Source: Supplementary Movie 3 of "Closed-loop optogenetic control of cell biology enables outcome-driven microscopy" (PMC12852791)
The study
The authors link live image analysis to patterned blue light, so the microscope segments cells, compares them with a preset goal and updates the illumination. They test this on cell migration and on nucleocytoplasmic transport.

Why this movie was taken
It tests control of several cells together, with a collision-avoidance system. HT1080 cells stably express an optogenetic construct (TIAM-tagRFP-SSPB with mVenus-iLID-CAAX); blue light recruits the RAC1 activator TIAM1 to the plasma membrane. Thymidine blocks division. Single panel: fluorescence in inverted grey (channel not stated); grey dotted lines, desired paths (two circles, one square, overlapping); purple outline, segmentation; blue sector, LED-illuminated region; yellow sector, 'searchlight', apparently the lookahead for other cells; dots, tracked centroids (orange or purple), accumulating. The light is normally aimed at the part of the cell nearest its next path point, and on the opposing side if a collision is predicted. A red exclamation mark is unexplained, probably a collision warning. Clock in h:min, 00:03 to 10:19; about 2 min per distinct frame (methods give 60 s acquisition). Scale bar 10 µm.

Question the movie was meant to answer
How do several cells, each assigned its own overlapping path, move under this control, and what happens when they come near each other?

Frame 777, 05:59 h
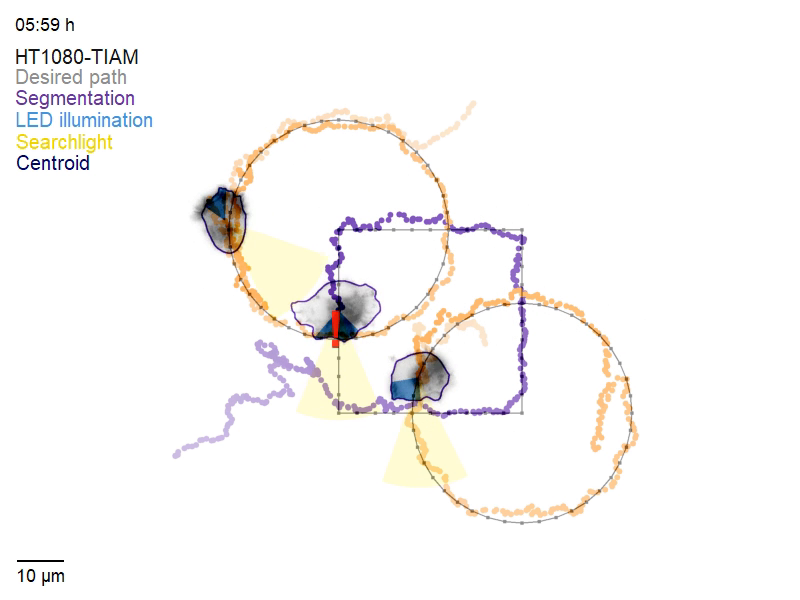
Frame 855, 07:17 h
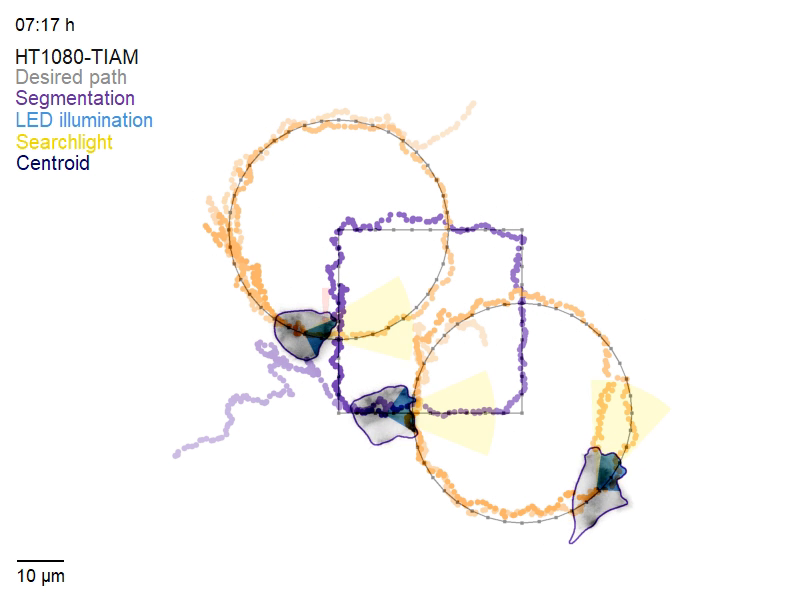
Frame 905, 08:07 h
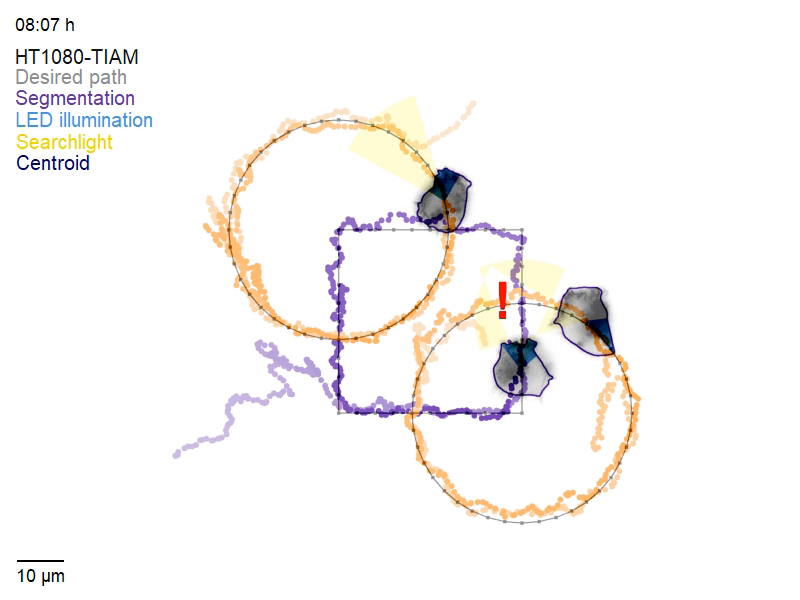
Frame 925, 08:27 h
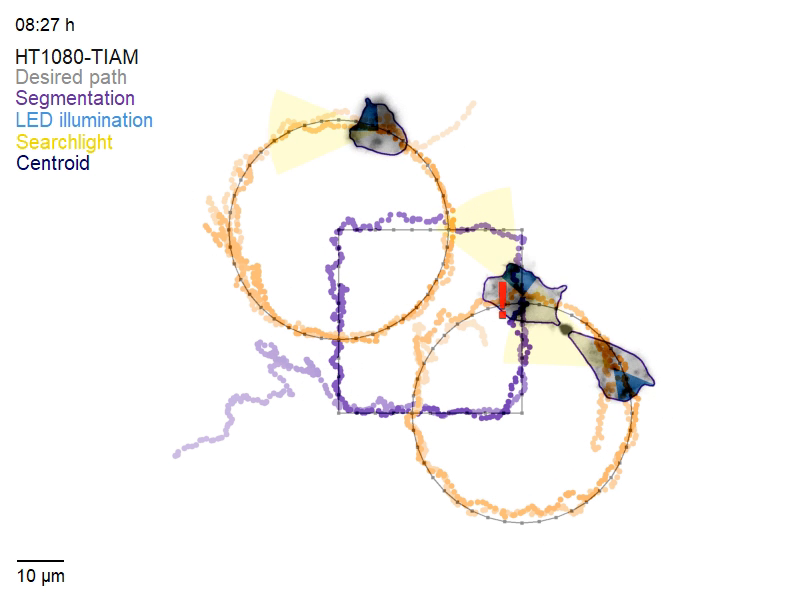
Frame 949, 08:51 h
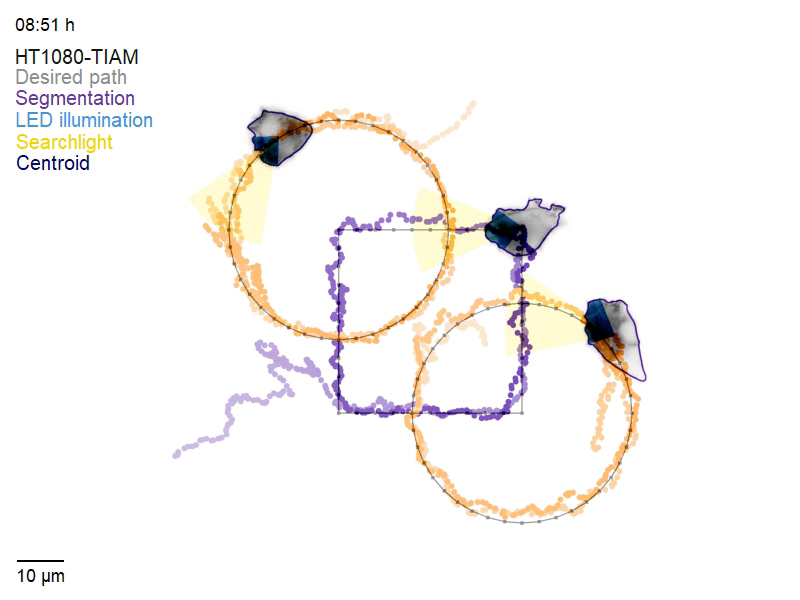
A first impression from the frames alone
Retreat seems to run out while the rear light is still on. From 05:39 to 05:59 the upper cell builds a front at its lit rear and backs up about 20 µm, as fast as it crawls forward. In nearly every view from 06:03 to 06:35 it is again rear-lit, yet it stops retreating, stretches between a dense lit end and a pale unlit front, and ends about 6 µm farther forward. At 09:43-10:01 the pattern recurs: about 6 µm of retreat in roughly the first 8 min, then a stall with the light almost always still on the rear. Front light, by contrast, sustains forward crawling for tens of micrometres. The same input therefore drives motion well at first and then loses effect when it opposes the earlier polarity. Possible causes are local adaptation of RAC1 signalling, recovery of the original polarity, adhesions holding the old front, or movement of the lit sector as the cell leaves its circle. Adaptation is a guess, since RAC1 is not measured.

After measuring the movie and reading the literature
Repeated rear light often fails to reverse cell
Light on its rear usually makes a steered cancer cell back up at steady speed, but rear light given again within minutes, after the controller has also lit the front, failed to do so in 4 of 5 runs in one movie, for reasons the movie cannot settle.

The cause cannot be settled from this movie. The light is updated every 60 s but only alternate minutes can be seen, RAC1 is not measured, and no isolated cell with a fixed rear sector exists in the movies opened.

What is seen is real. From 05:39 to 06:01 the upper cell backs up 21.9 µm at a steady 1.04 µm/min with its rear lit in 11 of 11 views, about as fast as it crawls forward (0.92 µm/min). From 06:01 to 06:35 the rear is lit in 15 of 18 views, yet the cell drifts 6-9 µm forward. In the last 8 rear-lit views the lit tip stands still, the unlit front creeps forward and the cell stretches from 16 to 22 µm. At 09:43-10:01 it again backs up about 6 µm and then stops.

The reading that retreat runs out with time is not supported: there is no slowing over 20 min in one run, while the other ends after about 8. Both ends coincide with a view in which the controller lit the front again. I therefore listed every rear-lit run of at least four views in the two cells that could be tracked. Fresh runs produced retreat in 4 of 5. Runs repeated within 10 min, with front light in between, produced clear retreat in only 1 of 5. This favours light history over elapsed time, but it is a split made after seeing the data, on 10 dependent runs from 2 cells.

Several measurements go against it. At 01:55-02:03 the upper cell retreated 6.3 µm directly after a rear-front flip. One fresh run of the right-hand cell (frames 905-911) did not retreat. The stall at 06:21-06:35 contains no visible front light. Single steps are noisy, and two-view runs mostly show no retreat, so response lag also counts. Hidden front light could explain the stalls entirely (about 30%). Otherwise two competing fronts fit best (about 45%); RAC1 adaptation remains a weaker guess. The light did not clearly leave the retreat-facing edge, although its angle to the path varied.

The paper describes pulling cells back and stalling them and marks these places in Fig. 2b, without analysing light history. The nearest work opened shows rear stimulation that only stretches polarised neutrophils or flips them transiently. What remains new is a small mesenchymal case in which rear light first works and then mostly fails. The per-minute illumination log, then rear light on isolated cells with or without one front pulse, would decide.

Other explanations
1. Unseen minutes contain enough front light to explain the stalls, with no cell memory: 30%. For: 60 s updates against 2 min views; frequent flips at 06:37-07:01. Against: 8 and 5 consecutive rear-lit views in the two stalls; visible front share only 3 of 18. Not testable here.
2. The old front keeps or regains intrinsic polarity whatever the light history: 12%. For: the unlit front advances at 06:21-06:35. Against: it was pulled back 22 µm just before.
3. Local adaptation of RAC1 signalling at the lit end: 8%. For: repeat stimuli fail more often and the lit tip is flat at 06:21-06:35. Against: no slowing in the 20 min run; sustained front light keeps its effect; one repeat run worked.
4. Light sector off the retreat-facing edge: 3%. The cell is up to 6 µm off its circle. Measured against the path tangent the rear-light cosine falls to 0.39-0.90, but against the retreat axis it is 0.88-1.00 in rear-lit views; I chose that axis to fit the observed retreat.
5. Segmentation or display artefact: 2%. The fluorescence mask drops the pale front; the purple outline, noisy by about 2 µm, gives the same stall.
Cell contact is unlikely for the upper cell: outlines stay separate in the views checked.

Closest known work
Nearest: PMC8595366 (opened). Optogenetic receptor stimulation at the rear of polarised HL60 neutrophils: some cells only elongate at the rear with an unyielding front, some flip transiently and revert after stimulation ends, and a strong rear is refractory. Same: rear light against an existing front, with stretch or reversion. New here: mesenchymal cell, TIAM1 input, and rear light that first works and then mostly fails on repetition.
PMC10553818 (opened): opto-PI3K in HL-60; insensitive backs, competing spots, local negative feedback on Rac with 90 s recovery half-time. Same: computer-driven competing stimuli. Differs: amoeboid cells, faster scale.
PMC8963884 (opened): opto-Cdc42 in RPE1 reorients the Nucleus-Golgi axis in about 3 h, so an internal axis could outlast light flips (inference).
PMC10150694, PMC13279283 (search abstracts only): competing leading edges; long-range Rac-Rho coupling.

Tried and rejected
My earlier claim that the right-hand cell and the upper cell simply retreat under uninterrupted rear light and fail after front light was too strong: listing every run found one repeat run that worked and one fresh run that did not. First mask followed the upper cell in 135 of 309 frames, a second gave no output; the red-channel mask followed it in 309 of 309. Undecoded frames requested, not available. Adaptation tested as slowing within the 20 min run: not found. Sector mis-aim tested by cosine to the retreat axis: not supported. Square cell not counted: trail dots contaminate its mask. Right-hand cell after frame 911 not counted: tracking drops out near its neighbour. In a check the upper cell's early runs (frames 511-541) use a mask smaller than the outline, though the outline moves back in the same pictures.

